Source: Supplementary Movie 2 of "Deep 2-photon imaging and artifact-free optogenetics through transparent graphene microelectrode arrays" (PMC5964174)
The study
The authors build see-through graphene electrode arrays, lay them on the exposed primary somatosensory cortex of anaesthetised mice, and test whether electrical recording can be combined with optical imaging and light stimulation.

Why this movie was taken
It is the wide-field blood-signal part of the tests, in one mouse (genotype not stated for this experiment). A camera images the cortex through the array under light of six wavelengths (560-610 nm); absorption is converted to hemoglobin changes relative to the pre-stimulus baseline. No fluorescent marker is used. Three panels show the same area: HbO (oxyhemoglobin, left), Hb (deoxyhemoglobin, middle), HbT (total, right). No colour key is given; red probably means increase, blue decrease, and near-white little change. Six 300 µs electrical pulses (3 Hz, 2 s) are given to the opposite whisker pad, starting at 0 ms. Average of 10 trials. The printed clock runs from -1000 to 8400 ms, about 200 ms per frame. No scale bar.

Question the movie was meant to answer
Do HbO, Hb and HbT change around the stimulus, and if so when, where and in which direction?

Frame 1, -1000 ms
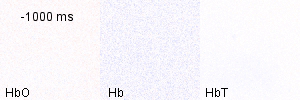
The barrel field of the mouse somatosensory cortex is resting here, its blood supply close to balance with its oxygen use one second before the whisker pad is stimulated. Whisker input normally travels through the trigeminal nuclei and thalamus to the opposite cortex, where it excites layer 4 neurons and their partners. In other rodent studies, active neurons, interneurons and astrocytes release signals such as prostaglandins and potassium that relax arteriolar smooth muscle and perhaps capillary pericytes; nitric oxide is often added, although blocking its synthesis left the whisker response unchanged in lightly anaesthetised mice (PMC12180670). Inflow then outpaces oxygen use, so HbO and HbT rise, and Hb is washed out, notably from draining veins, with the response peaking after a 2 s stimulus has ended (PMC12180670). The six pulses will test whether this coupling works, and can be seen, beneath the graphene array.

For now HbO and HbT sit near zero, and Hb shows only a weak, grainy offset, probably a slight decrease, spread evenly across the field. No arteriole, vein or patch of cortex stands out. Because the maps show change from baseline, this means vessels are holding steady, not that they are empty. The Hb grain, lacking any vascular pattern, is more likely measurement noise than physiology; averaging ten trials would also hide spontaneous vasomotion not locked to the stimulus.

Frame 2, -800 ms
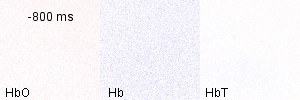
The cortex is still at rest, with no vascular response 800 ms before the first pulse. HbT stays near zero, so arterioles and capillaries beneath the array are holding about the same volume of blood. HbO looks very slightly raised and Hb keeps its faint, even decrease, but the shift since the last frame is no larger than the grain and follows no vessel or barrel-sized patch.

Opposite offsets in HbO and Hb with flat HbT could mean slightly better-oxygenated blood at constant volume, for instance from a slow drift in flow or oxygen use. More probably they come from splitting absorption into two pigments with overlapping spectra, where an error that raises one estimate lowers the other and largely cancels in the sum. Either way, a stimulus response will have to exceed this offset and be localised to count as neurovascular coupling.

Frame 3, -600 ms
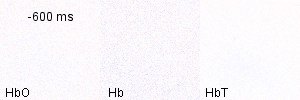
The cortex remains at rest, and its blood supply shows no sustained or localised change 600 ms before the first pulse. The field-wide Hb decrease has largely faded, leaving mixed grain, while HbO has lost its slight rise and sits at or just below zero. HbT is still almost flat; its faint lower-field decrease is too weak to call constriction.

HbO and Hb therefore shifted in opposite directions, across the whole field, within about 200 ms and with little change in volume. A real change in saturation would probably build more slowly and differ between arteries, veins and capillary beds, so this favours the pigment-separation error suggested earlier and weakens the idea of a slow drift in flow or oxygen use. Residual heartbeat or breathing effects, incompletely averaged over ten trials, remain possible. Because zero is set by the pre-stimulus period itself, small swings to either side of it are expected.

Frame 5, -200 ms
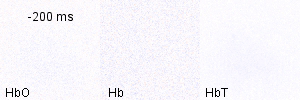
The resting cortex may be losing a very small amount of blood volume before any whisker input arrives. HbT and HbO have both slipped slightly since -600 ms, and by nearly the same amount in the far upper corner as in the central and lower field. The faint central-to-lower patch that now shows in HbT is therefore mostly an offset that was already there, made visible by a field-wide fall, rather than a local loss. Hb only flickers, with no matching pattern. The HbT change is tiny but persists from the previous frame, which makes it more credible as a slow drift than as grain.

HbO and HbT falling together point to less oxygenated blood in the tissue, unlike the earlier opposite offsets. Slightly rising arteriolar tone across the cortex could do this, probably as spontaneous vasomotion that ten trials did not average out, or as slow recovery from the preceding trial. Illumination drift fits an even fall at least as well. With the first pulse still 200 ms away, this cannot be an evoked response; it slightly lowers the starting level for one.

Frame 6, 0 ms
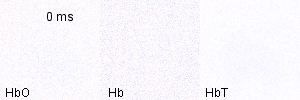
The whisker pad gets its first pulse at about this moment, but the cortical vessels show no response yet. HbO, Hb and HbT remain within their pre-stimulus flicker, as expected: in other rodent studies, whisker input excites layer 4 within roughly 10 ms, whereas arterioles take several hundred milliseconds to dilate. Neurons may therefore already be firing beneath the array, or be about to, but hemoglobin cannot report that directly.

The faint HbT decrease over the central and lower field persists without deepening and, if anything, is slightly weaker; HbO remains marginally low there. Blood volume is therefore not falling steadily into the stimulus, which weakens my suggestion of progressive arteriolar constriction and leaves a small baseline fluctuation or uneven illumination as likelier explanations. This near-zero map is the reference for what follows: an evoked response should rise out of it in one cortical region and outlast neighbouring frames.

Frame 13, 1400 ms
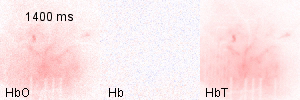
Active somatosensory cortex is now drawing in extra blood: its arterioles are probably dilating while the pulses continue (five of six delivered by now). Compared with distant cortex, HbT in the central-to-lower patch edges up from 200-400 ms; it passes baseline by 600 ms and strengthens with HbO through 1400 ms. Thin branching vessels and two small spots stand out, the spot nearer the patch first, by 600-800 ms, the pattern expected if surface arterioles and their diving branches widen and feed the capillary bed; vessel type is my inference. Pale stripes near the lower edge match the array's leads, not unresponsive tissue.

Hb rises locally before any washout. From 200 to 1200 ms the active patch holds more Hb than distant cortex, most clearly at 400-800 ms and roughly in the shape of the coming HbT response. The excess rides first on a field-wide Hb increase and then on a field-wide decrease, which hides it. Oxygen use may briefly outrun delivery, or added volume may bring Hb before flow speeds up. HbO shows no matching local dip, initial deoxygenation is disputed in other work (PMC6212489), and pigment-separation error is not excluded. By 1400 ms the excess is nearly gone.

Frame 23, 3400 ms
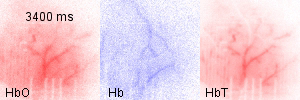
The active cortex is now flushing deoxygenated blood into its veins, the delayed half of neurovascular coupling. Since 1400 ms, HbO and HbT have risen strongly in the central-to-lower tissue and along one branching tree. Hb begins to fall along a second, differently routed tree by about 1600 ms, faintly at first; by 2400 ms the tree is plain, and the decrease deepens and spreads through 3400 ms. The split supports my inference: the HbT tree is probably dilating arterioles, whereas the Hb tree is probably veins receiving blood that crossed the capillaries too fast to give up its usual share of oxygen. The upper Hb trunk also follows the widest, darkest surface vessel in a companion image of this cortex. In other mouse work whisker stimulation likewise lowers Hb in draining veins (PMC12180670). The same trunk nearly matches a pale line in HbT, as expected if that vein exchanges Hb for HbO with little widening.

The last pulse came near 1670 ms, so the response outlasts its input. HbT has levelled off and looks slightly weaker in the outer tissue and at the small upper spot, while Hb still falls; arteriolar tone may be starting to recover while venous washout continues. The diffuse Hb decrease is mostly real and local, because it deepens steadily relative to distant cortex; only its field-wide steps suggest pigment-separation error.

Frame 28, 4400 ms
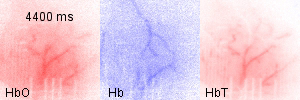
The active cortex is giving back some of its extra blood while its veins go on clearing deoxygenated blood. HbT fades steadily from 3400 to 4400 ms, in the tissue, along the probable arteriolar tree and in the small upper vessel, supporting the recovery suggested last time. Arteriolar smooth muscle is probably regaining tone as dilating signals wane after the last pulse. The tree still stands above baseline, so relaxation is only partly reversed.

Hb meanwhile falls further along the same venous tree and in the surrounding tissue. Blood supply therefore probably still exceeds oxygen use, with transit through capillaries and veins delaying the washout, although shrinking volume also removes some Hb.

HbO weakens until about 4000 ms, then picks up slightly at 4400 ms just as Hb drops across nearly the whole field, with no HbT rise. That last step is probably inflated by pigment-separation error; the slower venous decrease is the firmer evidence.

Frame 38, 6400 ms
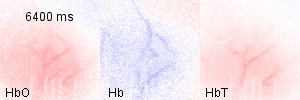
The active cortex is returning toward its resting blood supply, but slowly, with the last pulse now nearly five seconds past. HbT has fallen by roughly a third in the patch since 4400 ms, and the main HbT tree's excess over neighbouring tissue by about two-fifths. Arterioles, capillaries and small veins therefore seem to be emptying together, with no clear sign that one leads. The small upper vessels have faded into the background well before the main tree, so tone probably recovers sooner in those branches.

Much of the HbO loss came in one step at 5200-5600 ms, when HbO fell and Hb rose across the whole field with a smaller fall in HbT. Hb then partly returned while HbT did not. A brief, widespread drop in blood supply could contribute, but pigment-separation error or illumination drift probably accounts for much of it. The broad Hb recovery is therefore partly misleading: relative to distant cortex, the patch has regained only about a fifth of its lost Hb, and the venous tree remains clearly below baseline. Drainage of well-oxygenated blood probably continues at a lower level.

The upper corner farthest from the patch shows low HbO and high Hb after that step, but its HbT is back within its pre-stimulus range. This gives little support for local constriction or an undershoot there.

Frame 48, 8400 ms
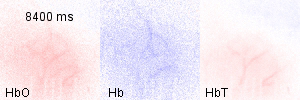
The active cortex continues toward rest, but it has not fully recovered 6.7 s after the last pulse. HbT has fallen by about half in the tissue since 6400 ms and by about two-fifths in the excess along the probable arteriolar tree. That tree remains the clearest feature, so arterioles are probably still slightly dilated.

The venous Hb tree persists but stands out about a third less from its surroundings than at 6400 ms, and Hb in the patch has moved back toward that in distant cortex by roughly a quarter. Washout of deoxygenated blood is therefore waning, even though the whole Hb map looks lower than before. That map nearly reaches baseline at 7400 ms, then drops across the field by 8000 ms as HbO rises and HbT barely changes. Pigment-separation error explains this drop better than a second inflow of blood. The earlier step at 7000-7400 ms differs, because HbT fell with HbO across the field; a small widespread loss of blood volume or illumination drift could contribute.

The far upper corner ends with a slight HbT decrease, but its raised Hb and lowered HbO largely vanish with the 8000 ms shift. Only a small volume loss there is credible; mild constriction or slow drift could cause it.

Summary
Whisker input excites neurons in the opposite somatosensory cortex. In other rodent work, signals from active neurons, interneurons and astrocytes then relax arterioles, so blood supply outpaces oxygen use. Here the cortex showed only weak, mostly field-wide fluctuations before 0 ms. From 200 to 1200 ms the active patch held slightly more Hb than distant cortex, partly hidden by field-wide shifts. HbT edged up there from 200-400 ms, passed baseline by 600 ms, and by 1400 ms HbO and HbT marked a central-to-lower patch with fine vessels. From about 1600 ms, plainly by 2400 ms, Hb fell along a second tree, probably veins receiving well-oxygenated blood from the active tissue. HbT peaked near 3200 ms and then faded, probably as arterioles regained tone, but venous and tissue Hb continued falling through 4400 ms. The response thus outlasted the last pulse (near 1670 ms) by seconds. At 8400 ms the probable arteriolar tree still held extra blood and the veins still showed low Hb, so recovery was incomplete. These maps do not report neuronal firing, vessel diameter or flow. The companion electrode recording shows field potentials peaking about 10-15 ms after most pulses, larger in the lower rows of the array, roughly over the hemodynamic patch.

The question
Yes, mostly clearly: all three signals change after stimulation, assuming the inferred colour key, which is supported by HbT following a weighted sum of HbO and Hb. HbT rises from 200-600 ms, and HbO strengthens with it through 1400 ms, in the central-to-lower cortex and along one vessel tree. Hb first rises slightly in the patch relative to distant cortex, then falls, with a vascular pattern from about 1600 ms along a different tree, and remains strongly reduced at 4400 ms. All are weaker but unrecovered at 8400 ms. The 1400, 3400 and 4400 ms frames are strongest, against the baseline frames. The absolute size of diffuse HbO and Hb changes is only partly answered, because field-wide opposite shifts suggest pigment-separation error; comparison with distant cortex removes much of this. One mouse, without displayed unstimulated trials, limits generality.

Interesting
1. The active patch holds extra Hb from 200 to 1200 ms, before the washout. Oxygen use may lead delivery, or volume may add Hb before flow speeds up. I am fairly confident of the local difference, less of its cause, since HbO shows no local dip and the initial dip is disputed (PMC6212489). Unstimulated trials, tissue-oxygen probes and laser-speckle flow imaging could test it.

2. The probable veins lose Hb about a second after HbT starts rising. This may reflect transit through capillaries plus early oxygen use offsetting dilution. I am fairly confident of the delay, less of its cause. Two-photon imaging of vessel diameter and red-cell speed, with an oxygen probe and a dye bolus to identify veins, could test it.

3. Small upper vessels reach most of their HbT rise by 1400-1600 ms and fade by 6400 ms, while the main tree peaks near 3400 ms and persists to 8400 ms. Branches may differ in distance from active neurons or in arteriolar tone. The timing difference is secure; the cause is a guess. Calcium imaging of neurons and smooth muscle alongside vessel diameter would help.

